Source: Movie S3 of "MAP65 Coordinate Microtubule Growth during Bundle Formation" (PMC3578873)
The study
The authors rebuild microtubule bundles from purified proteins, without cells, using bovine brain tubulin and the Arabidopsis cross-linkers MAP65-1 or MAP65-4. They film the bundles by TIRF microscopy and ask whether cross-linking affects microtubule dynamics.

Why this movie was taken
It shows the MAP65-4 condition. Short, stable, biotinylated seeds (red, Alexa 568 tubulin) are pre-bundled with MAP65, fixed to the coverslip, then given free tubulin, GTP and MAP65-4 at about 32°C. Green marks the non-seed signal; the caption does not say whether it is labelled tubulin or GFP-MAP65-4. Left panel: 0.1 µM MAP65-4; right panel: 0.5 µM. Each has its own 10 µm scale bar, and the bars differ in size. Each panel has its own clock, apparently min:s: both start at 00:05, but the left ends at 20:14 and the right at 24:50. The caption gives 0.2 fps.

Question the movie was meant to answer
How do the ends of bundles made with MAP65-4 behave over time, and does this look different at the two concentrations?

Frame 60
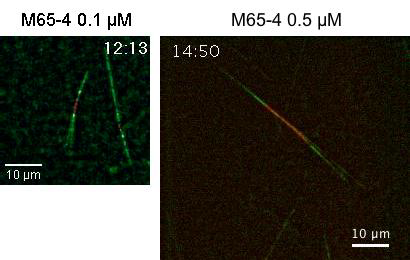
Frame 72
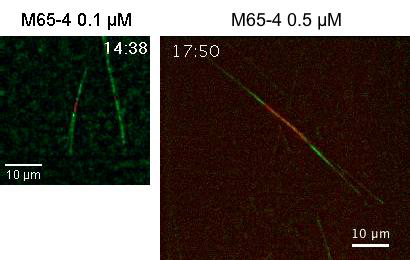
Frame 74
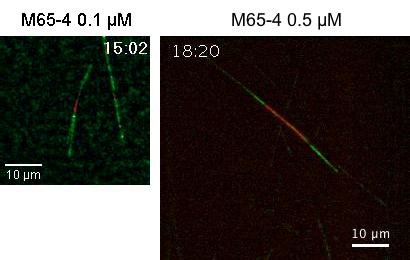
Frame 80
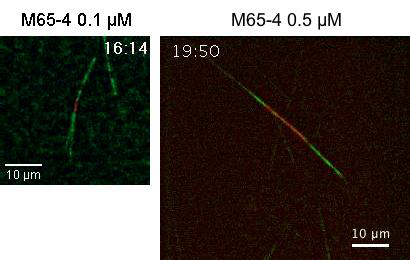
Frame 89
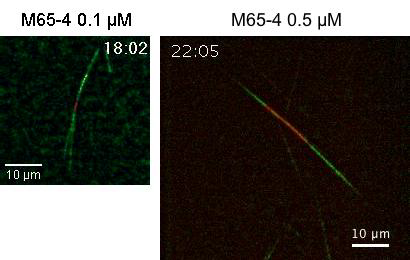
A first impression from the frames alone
Retreats of the same bundle end stop in a similar zone, about 7–9 µm past the seed, next to a recurring bright patch. Seen: the extension shortens from about 16 µm past the seed to near 8 µm at 11:37–12:13, falls back to roughly 8–9 µm at 14:13–14:38, and drops from about 16 to 9 µm just after 18:02. Before the first and last of these losses, a brighter patch lies roughly 6 µm past the seed, and the retreating tip stops at or just outside it. The visible tip also returned to 7–9 µm after the confusing disappearances of 06:25–08:37. Known: single microtubules usually shrink back to their seeds unless rescued, and MAP65-4 is reported to raise rescue. Inference: a fixed place on the bundle, such as the front of a long-lived neighbour, a multi-strand overlap, a cross-linker cluster or a GTP-tubulin remnant, may repeatedly stop shrinkage. The notes describe each stop but not that the positions coincide. Caveats: only three or four events, the extension swings in and out of the TIRF layer, and it looks shorter and dimmer (about 4–5 µm) near 12:49.

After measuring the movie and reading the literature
Bundle end halts where a hidden neighbour ends
In one small microtubule bundle the shrinking tip seemed to halt three times about 9 µm from its seed, but after each halt roughly half the light behind the tip was lost within 24-36 seconds, so the halt is best read as a shorter neighbour coming into view while the long microtubule goes on shrinking.

In the 0.1 µM MAP65-4 panel an extension grows from one tethered seed. The first reader saw its tip halt repeatedly at a similar distance, beside a bright patch, and proposed a fixed place that stops shrinkage.

What could not be tested comes first. Strand number was inferred from display-scaled brightness, frames are 12 s apart, and only three events in one bundle are usable.

The halts do coincide: 8.6-8.9, 9.7 and 8.6-9.2 µm past the seed. The starting length is unknown because the panel ends at about 13 µm, and the earlier event looks like the filament leaving the TIRF layer. A bright patch near 6 µm does recur through the movie, in 6 of 9 epochs, but lies 2.5-4 µm inside the halts. In the third event a separate bright edge grew from 3.8 to 8.1 µm before the tip was left beside it, as a second, growing microtubule would.

The main result concerns what follows the halt. If shrinkage had stopped, the light behind the tip should stay. In 3 of 3 events it fell, by 55%, 44% and 41%, within 24-36 s. The largest fall over equal lags elsewhere was 23% (n = 44 and 39), and the lower extension of the same seed did not dim. In 2 of 3 events the bright edge ran back towards the seed, at about 15-19 µm/min, within the published shrinkage range. The simplest reading is that the long microtubule kept shrinking and its shorter neighbour became the visible tip.

Several measurements go against this. In event 2 the main bright edge sat near 6.5 µm, well inside the 9.7 µm halt, and frame 72 is too dim to follow. After events 1 and 3, light at 3-4.6 µm stayed above the single-strand level, so a rescue further in remains possible. The exposed neighbour did not grow in frames 90-93, and brightness ratios are not a clean two.

An outer end falling back to an inner front is also visible by eye at 0.5 µM and with MAP65-1, while one microtubule without MAP65 shrank to its seed.

The source paper already contains the behaviour: kymographs in Figs 1D, 5C and S2A, and Fig. 4C, which draws shrinkage both stopping at and persisting behind a neighbour's end. Bonds of MAP65-4 are given a 70% chance of removal. What is left is a caution: traces follow the longest microtubule, so a hand-over can resemble a rescue. Its frequency is untested.

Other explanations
(a) True arrest at the neighbour's end by MAP65-4 bonds (the paper's 1-pR branch). For: stop near a front in 2 of 3. Against: light behind the tip should persist, but falls 41-55% in 3 of 3. About 12% for at least one lasting arrest; a pause under 12 s, or a rescue further in at 3-4 µm, is not excluded.
(b) A fixed rescue site (GTP-tubulin remnant, cross-linker cluster, surface mark). For: a stationary bright patch near 6 µm does recur, and stops cluster at 8.6-9.7 µm. Against: the patch is 2.5-4 µm inside the stops, the light behind the halt is lost, and in event 3 a moving front reached the stop point. About 8%.
(c) Height or TIRF effects. For: frames 31-40, 61, 63 and 72 dim overall, and the fixed bright bands near 6, 8 and 10.5 µm may be optical. Against: the lower extension does not dim and the survivor stays sharp in frames 90-92. About 10% as the main cause of the post-halt loss; higher for event 2.
(d) Drift or repeated frames: seed position is steady within about 2 px and no frames repeat. Negligible.

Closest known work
Nearest: PMC3578873 (opened; the source). Same: stepped kymographs and a model that includes shrinkage continuing behind a neighbour's end. Left as new: only the position and brightness measurements of three events in one 0.1 µM bundle.
PMC9018073 (opened by passages): rescues cluster at overlap edges in fission yeast anaphase and need Ase1 for that distribution; true rescue in antiparallel overlaps in cells, unlike here.
PMC3260198 (opened by passages): GMPCPP islands rescue single microtubules reproducibly; matches rival (b), without bundling.
PMC10752587 and PMC6616649: search results only, not opened.

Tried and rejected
A check kymograph was plotted upside down and replaced by a check. Step fits jump between solutions; edges were also taken at several thresholds. Right-panel kymographs in checks were misplaced; a check is usable, except the S2 1.25 µM line and one S1 line. My first draft said that the patch is not fixed; a check shows that a fixed patch near 6 µm does recur, so that claim was withdrawn and limited to the moving edge in event 3. It also said that brightness fell to the single-strand level; this fails at 3-4.6 µm. Frames 31-40 were rejected as a stop.

